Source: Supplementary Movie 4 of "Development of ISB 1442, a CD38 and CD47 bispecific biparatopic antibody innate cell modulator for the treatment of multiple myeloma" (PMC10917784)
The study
The authors engineer an antibody, ISB 1442, with two arms against different sites on CD38 (a myeloma surface protein), one low-affinity arm against CD47 (a widely expressed "don't eat me" signal), and an Fc part modified to engage immune cells. They test its effects on tumor cells in culture, in mice and in patient samples.

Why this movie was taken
It is part of a live-imaging test of target selectivity; a companion movie uses an anti-CD47 antibody (hu5F9) instead. Human monocyte-derived macrophages (blue, CellTrace Violet) are mixed with two versions of the human myeloma line NCI-H929: CD38-positive wild type (red) and CD38 knockout (green). Tumor cells were labeled with CFSE or a far-red dye. ISB 1442 is present at 8 nM. Single panel, confocal, 20x water-immersion lens. The methods state one image every 5 min for about 2 h (26 time points); this file has 22 frames and no printed clock, so exact times are uncertain. Scale bar 20 µm.

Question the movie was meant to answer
With this antibody present, how do macrophages interact with each of the two tumor cell types over time, and does CD38 matter?

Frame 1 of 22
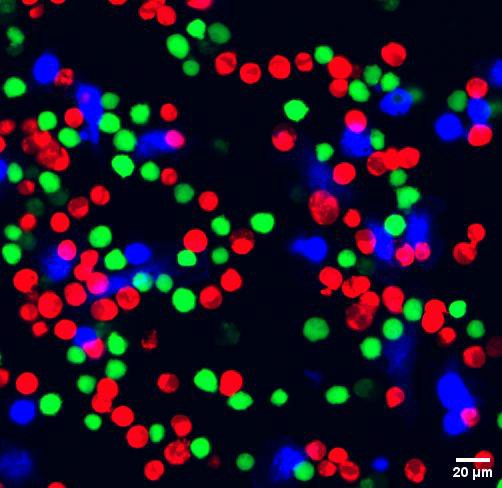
Three human cell populations share this dish, and the macrophages must choose between two myeloma targets that differ in CD38. A macrophage weighs "eat" signals, mainly antibody Fc tails engaging its Fcγ receptors, against "don't eat me" signals from CD47 binding its SIRPα, which restrains the actin-driven cup that would wrap the target. ISB 1442 is built to tip both sides at once on the same cell: its two CD38 arms anchor it, which should let the weak CD47 arm block CD47 locally while the Fc recruits the macrophage. Knockout cells presumably still display CD47 but offer no anchor, so they test whether CD38 is needed.

The encounter is already under way. Several macrophages press against wild-type cells, and at about ten sites the wild-type and macrophage dyes overlap, suggesting early cups or engulfed cells, although a cell lying above or below a macrophage could look similar. Macrophages touch about twenty cells of each type, so contact alone does not show selectivity; about five knockout cells overlap macrophage dye in part, and only one over most of its area. Most tumor cells of both types remain free and round. The short chains of wild-type cells are no more common than expected by chance from their greater number, so they give no evidence of antibody bridging.

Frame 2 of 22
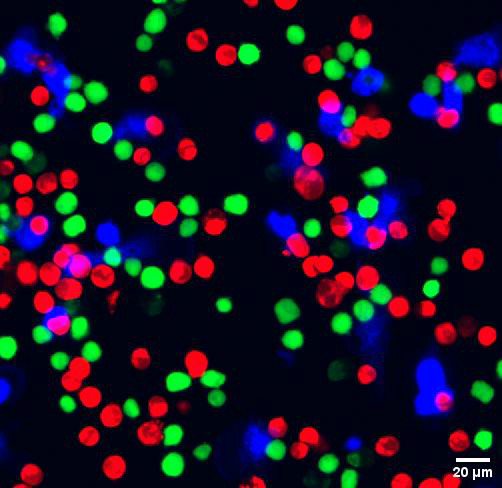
The macrophages are moving from contact to wrapping, mostly around wild-type cells. Nearly every cell has shifted together, so I read only changes relative to neighbours. Near the centre, a macrophage extends past a knockout cell and meets a wild-type cell it had not touched. Above it, another macrophage overlaps more of the wild-type cell it already held and gains a second overlap at the end of a wild-type chain, while the knockout cell pressed against its side stays separate. At left, two wild-type cells that sat at macrophage edges now lie largely within macrophage dye, and a previously bare-looking one has acquired a macrophage-dye rim, although a focus change could contribute.

Such progress within one interval, nominally about five minutes, fits Fcγ receptors driving actin-based cups, probably helped by local CD47 blockade. A few knockout cells also overlap macrophages, so selectivity is a trend here, and completed uptake remains unproven.

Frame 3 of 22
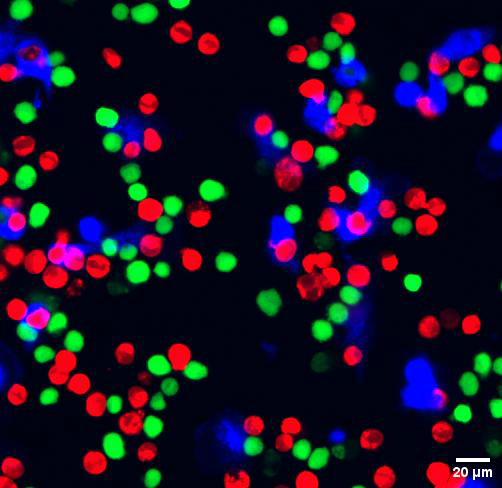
Macrophages continue to take in mainly CD38-bearing cells. The clearest case is near the centre, where a macrophage moves relative to its neighbours and spreads over a wild-type cell it had only held at its tip. Its dye now borders most of that cell, while the knockout cell beside it stays outside. At left, a macrophage already overlapping one wild-type cell now overlaps a second in the same cluster, and in the upper-left corner macrophage dye closes more completely around another.

Right of centre, a knockout cell cradled between macrophage lobes now sits farther out. This touch without capture is expected if too little antibody is anchored there to cluster Fcγ receptors and sustain actin-driven closure.

Selectivity is not absolute: two knockout cells, one at lower left and one near the top, gain partial overlap with macrophages, from early wrapping or from stacking. At lower right, a wild-type cell now shows only as a crescent at its macrophage's edge, partly covered or tilted out of plane, so overlap need not mean sealed uptake.

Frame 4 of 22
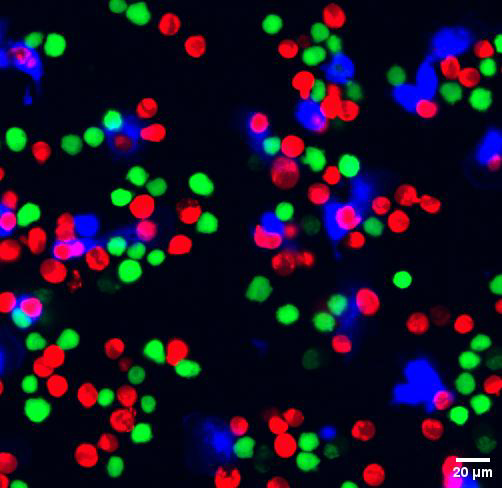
Wrapping advances at some contacts and lets go at others, as expected while a cup is still open and held only by receptor–antibody bonds. At lower right, the wild-type cell seen as a crescent is round again and sits at the macrophage's edge between two short lobes, like an open cup rather than a closed one. At upper left-centre, another macrophage has closed around a wild-type cell that is now dimmer and rimmed by macrophage dye. Uptake is likely, but the dimming is more probably depth than digestion within one interval. The paired wild-type cells at left stay enclosed, and the central one remains in a thin cup at its macrophage's end.

Not every CD38-bearing contact progresses. At upper right, a wild-type cell that overlapped a macrophage junction now appears free beside it, and the wild-type cell at the flank of the macrophage right of centre has moved off.

Knockout cells behave less consistently: one apparently leaves the upper-left-centre macrophage while its neighbour gains overlap, and two near the centre also overlap more. Antibody-independent adhesion or stacking could explain this, so the wild-type bias is less clear-cut here.

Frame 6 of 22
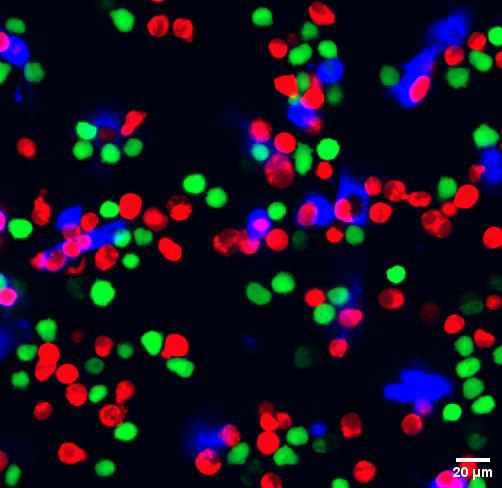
Macrophages are now carrying cups through to near-complete wrapping, mostly on CD38-bearing cells. At upper right, a macrophage advances around the wild-type cell at its tip, drawing it from edge to interior as the captive elongates, as expected if Fcγ-receptor-driven actin squeezes it while closing. The macrophage right of centre resolves into what look like two. One still holds its wild-type cell, now beside a large dye-free space that could be a vacuole or spacious phagosome. The other has wrapped a second wild-type cell, probably the one I described as having moved off, so early release need not be final.

At the bottom, a macrophage gains overlap with two wild-type neighbours while an adjacent knockout cell stays outside. Similarly, knockout cells gather around the upper-left-centre macrophage without clear capture, supporting recognition rather than proximity as the limiting step. Its wild-type captive remains dim, still without proof of digestion. A few knockout overlaps persist elsewhere.

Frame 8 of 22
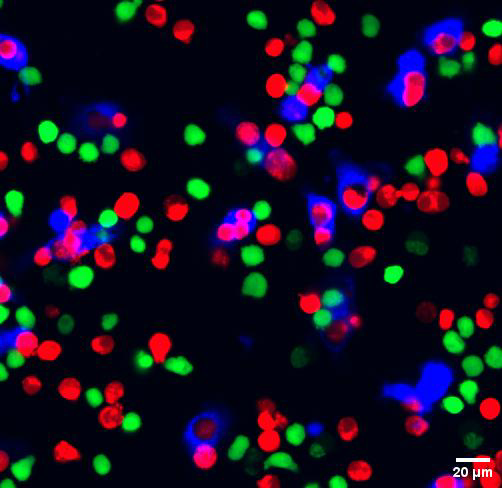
Macrophages are now engulfing CD38-bearing cells one after another. In nominally ten minutes, the central macrophage goes from one captive to three, moving over neighbouring wild-type cells while the knockout cell against its side stays out. The upper-right macrophage draws in a flanking wild-type cell and rings it completely. At the bottom, a wild-type cell passes from edge to interior, encircled, as a second gains overlap below. Below centre, a macrophage takes in a wild-type cell within one interval while two knockouts rest against it. The last two captives dim on entry, like the earlier one in the upper-left-centre macrophage; all three hosts are faint and spread, so depth is a likelier cause than digestion. The edge-to-interior sequence makes true uptake likelier than stacking, and a captive does not stop the next meal. Live imaging with another CD38 antibody, daratumumab, likewise showed one mouse macrophage engulfing five lymphoma cells in about 15 min (PMC4622648).

Right of centre, the captive now fills more of the dye-free space it occupies, so that space is probably a roomy phagosome around the cell rather than a separate vacuole.

Knockout cells remain bystanders around the upper-left-centre macrophage, which overlaps one end of a stretched wild-type cell. A few knockout overlaps persist, but none clearly advances to enclosure, strengthening the CD38 bias.

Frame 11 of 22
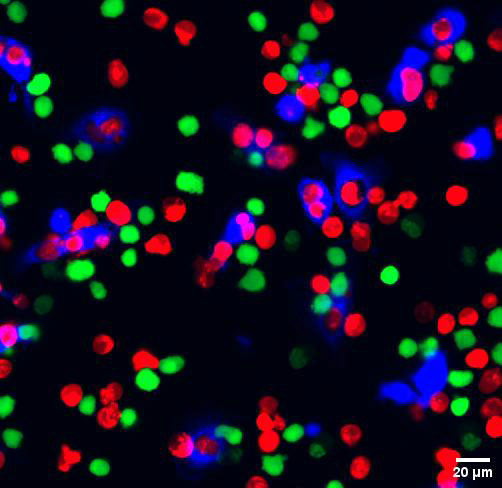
Macrophages are completing some meals while losing grip on others, so the outcome seems to be settled during cup closure. Right of centre, the wild-type cell at one macrophage's end is drawn inside early in the interval, and the macrophage then keeps both captives in a compact body. Next to it, the cell in the roomy compartment shifts within a space that persists, which weakens my idea that it was filling it. The upper-left-centre macrophage pulls in its second wild-type cell: what showed at its edge was only one end, and a cell about 10 µm across passes inside, leaving a fragment trailing behind as it enters.

At the far right, a macrophage parts from a knockout cell and later overlaps a wild-type one, the exchange expected if CD38 supplies the antibody anchor. But the bottom macrophage's second wild-type target now overlaps only at its edge. The central macrophage stretches until its third captive bulges at its tip under little dye, so that cup was probably not yet sealed.

New knockout overlaps appear at the bottom, lower right and left edge. None is clearly enclosed, so they may be adhesion or stacking.

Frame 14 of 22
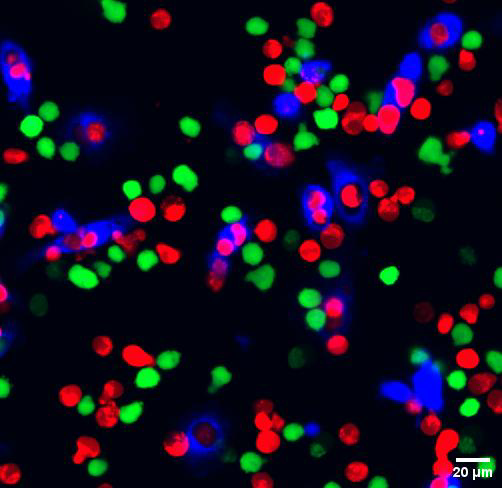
Macrophages are adding CD38-bearing cells to existing meals while releasing most knockout contacts. The upper-right macrophage, still holding its captive, extends onto a second wild-type cell; macrophage dye covers that target within the last interval, so this capture is quick but its closure is unproven. The central macrophage gathers its tip-held cell into its body, ringing it with dye, and overlaps another beyond, so that contact was a stalled cup rather than a failed one.

The selectivity test is clearest at two macrophages. At the bottom, the overlapping knockout stretches, detaches and leaves, while the wild-type captive lies dim in a sharply rimmed compartment, probably a phagosome. Below centre, two knockout cells come clear as a wild-type cell overlaps the macrophage, whose earlier dim captive stays put. This fits weak adhesion without enough anchored Fc to sustain a cup.

CD38 does not guarantee capture: the far-right macrophage holds its wild-type neighbour only at the edge. Small wild-type-dye spots within it, and more numerous ones in the macrophage near the top that touches an uncaptured wild-type cell, could be nibbled fragments. Knockout overlaps persist at lower right and above centre.

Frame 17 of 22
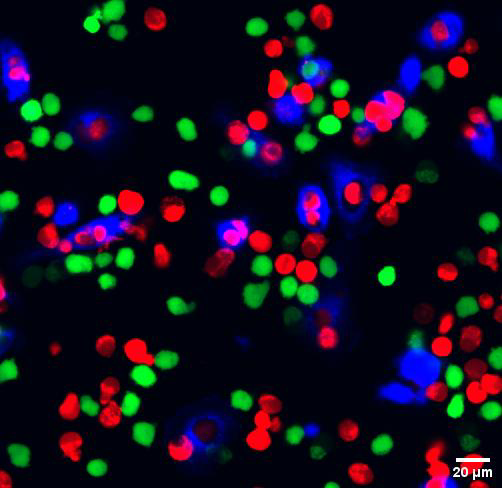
Macrophages are keeping their captives and still exchanging CD38-bearing cells held by open cups. The central macrophage contracts into a compact body that now contains the cell it had gathered from its tip along with its earlier captives; the fainter wild-type cell it had overlapped beyond is left outside, touching its tail. Below centre, wild-type cells at the macrophage's edge change places from one interval to the next, while the dim captive taken earlier stays inside. In reconstituted Fcγ-receptor engulfment, too, cups that fail either stall part-way or retract (PMC8175083). The ringed captives at the bottom and right of centre keep their places, fitting closed phagosomes, although the bottom one dims by about a third.

The upper-right macrophage keeps a second wild-type cell beside its first and reaches a third. The far-right macrophage elongates along two wild-type cells, still only at its edge.

A real exception appears near the top: a knockout cell beside a macrophage ends up inside its outline, bordered by macrophage dye. Uptake is likely, perhaps through CD38-independent recognition, though stacking remains open. CD38 therefore seems to bias capture without strictly gating it. The lower-right knockout overlap merely comes and goes.

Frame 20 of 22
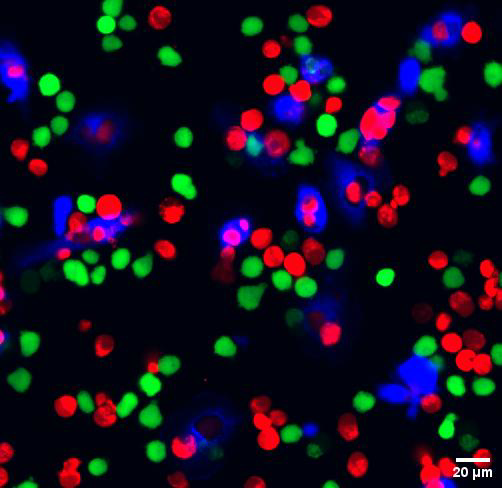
Macrophages are mostly holding the meals they have, and one gathers in another CD38-bearing cell. At left, a loosely touching wild-type cell stretches between two macrophages, then rounds up against the larger, already-fed one, partly overlapped by its dye. The smaller macrophage elongates alongside. Stretching followed by rounding suggests a pull through bonds under tension, perhaps Fc–Fcγ receptor links, though sealing is unproven. Older captives stay in place, but the bottom one loses about 40% of its dye and the second upper-left-centre one more than a quarter, while free wild-type cells keep theirs. Dye loss in a maturing phagosome could do this, as could a change in depth.

Edge contacts stay reversible: the far-right macrophage keeps one wild-type neighbour and loses the other, so antigen alone does not commit a cup.

The apparent knockout captive near the top fades to faint mottling inside a macrophage that remains visible. It may have left focus, but in the companion anti-CD47 movie knockout cells plainly enclosed by macrophages fade in the same way while the macrophage dye stays bright. If the dye is CFSE, acidification could contribute, since fluorescein loses brightness at low pH. Knockout uptake could then be undercounted. Another knockout cell remains overlapped by the macrophage above centre, so the CD38 bias remains incomplete.

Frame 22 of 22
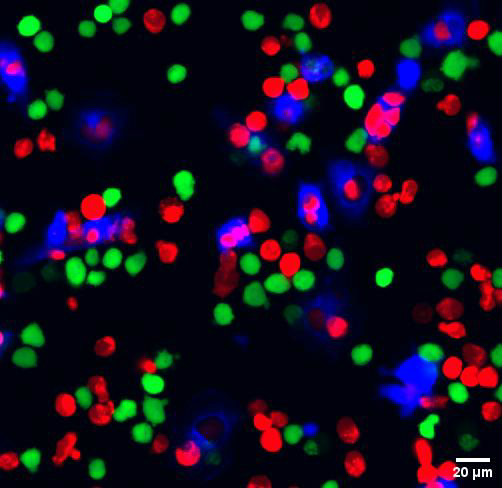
By the end, macrophages hold mostly CD38-bearing cells and are still recruiting more. At left, a wild-type cell arrives at the well-fed macrophage's far end and is partly overlapped by its dye one interval later, while the smaller macrophage presses against the wild-type cell between the two. A knockout cell shifts along their neighbour without being held.

At the upper-right cluster, macrophage dye now separates several wild-type cells, suggesting membrane between individual cups or phagosomes. The lower-right macrophage's wild-type neighbour shrinks from round to a stretched, partly overlapped remnant, and the far-right one narrows at its macrophage's tip. Both could reflect pulling, nibbling (trogocytosis) or tilting out of plane. Older captives stay where they were but not unchanged: the bottom one keeps its size at about a quarter of the brightness it had at frame 13, and the one in the roomy compartment has narrowed from about 12 to 9 µm since frame 9. Early breakdown would fit, but slow changes in depth could too.

Knockout mottling persists inside the macrophage near the top, favouring internalised material over a passing overlap, and the overlap above centre also remains. CD38 thus biases capture rather than strictly gating it, probably by anchoring Fc and local CD47 blockade; this movie cannot separate those contributions.

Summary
Macrophages engulf when "eat" signals, chiefly antibody Fc engaging Fcγ receptors, outweigh CD47–SIRPα restraint. ISB 1442 is designed to anchor on CD38, placing Fc and CD47 blockade on the same cell. At frame 1 (time zero) some wild-type cells already overlapped macrophages, while most tumor cells were free and both types were touched about equally. By frame 4 (nominally 15 min) macrophages had wrapped more wild-type cells, and by frame 8 (35 min) several held two or three, ringed by macrophage dye. From frames 8 to 17 (35–80 min) well-wrapped captives stayed put, while cells held at edges were gained and lost, so commitment probably comes at cup closure; the central macrophage did eventually gather in a cell it had held at its tip. By frame 22 (about 105 min) the upper-right macrophage held a cluster of wild-type cells and the left one was still gathering more, while some older captives had dimmed or shrunk. Most knockout contacts ended in release or bystander status, with a few exceptions. Many wild-type cells remained free. Times assume five-minute frames. Sealing and digestion were not measured.

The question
The movie answers it partly. With ISB 1442 present, macrophages touch both tumor types but mainly wrap and keep CD38-positive cells. By an approximate automated count, cells touched went from about 24 to 29 for wild type (of 87 and 72 cells) and from 22 to 9 for knockout (of 62 and 59) between frames 1 and 22; cells more than half covered by macrophage dye went from 9 to 24 to 18 for wild type and 4 to 5 to 1 for knockout at frames 1, 8 and 22. The bottom macrophage is a clear contrast, keeping its wild-type captive while a knockout detached by frame 14. CD38 therefore matters here, but neither guarantees capture nor is strictly required: edge-held wild-type cells escaped, and a knockout appeared inside a macrophage near the top at frame 17. In the companion anti-CD47 movie several knockout cells are plainly enclosed, so these cells can be eaten when CD47 is blocked without needing CD38. One field per condition and no antibody-free control with these cells prevent attributing the whole bias to ISB 1442, or separating Fc engagement from CD47 blockade; stacking in depth is unresolved, and dye fading could hide some knockout uptake.

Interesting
Macrophages differ in appetite. The central and upper-right ones held several wild-type cells, while the large lower-right one held none convincingly at frame 22 despite close neighbours. I am fairly sure of the difference; Fcγ-receptor or SIRPα levels, or activation state, could explain it. Tracking single macrophages, then staining those receptors, would test this.

The knockout inside the top macrophage at frame 17 became faint mottling by frame 22. Enclosed knockout cells in the anti-CD47 movie fade likewise, so CD38-independent uptake, perhaps of a dying cell, followed by acid quenching of CFSE or by breakdown, is plausible. Confidence is moderate for uptake, low for the cause of fading. Z-stacks, a viability dye, a pH-insensitive label and a dye swap would help.

Captives fare differently: right of centre, one sits in a persistent dye-free space (frames 6–22) and narrows from about 12 to 9 µm, while the bottom one stays tightly ringed at about 10 µm but loses some three quarters of its dye between frames 13 and 22, as free wild-type cells stay bright. Phagosomes may differ in fluid uptake or maturation, though depth may contribute. Confidence is moderate for the difference, low for its cause. Membrane and LAMP1 markers with a pH probe would test it.

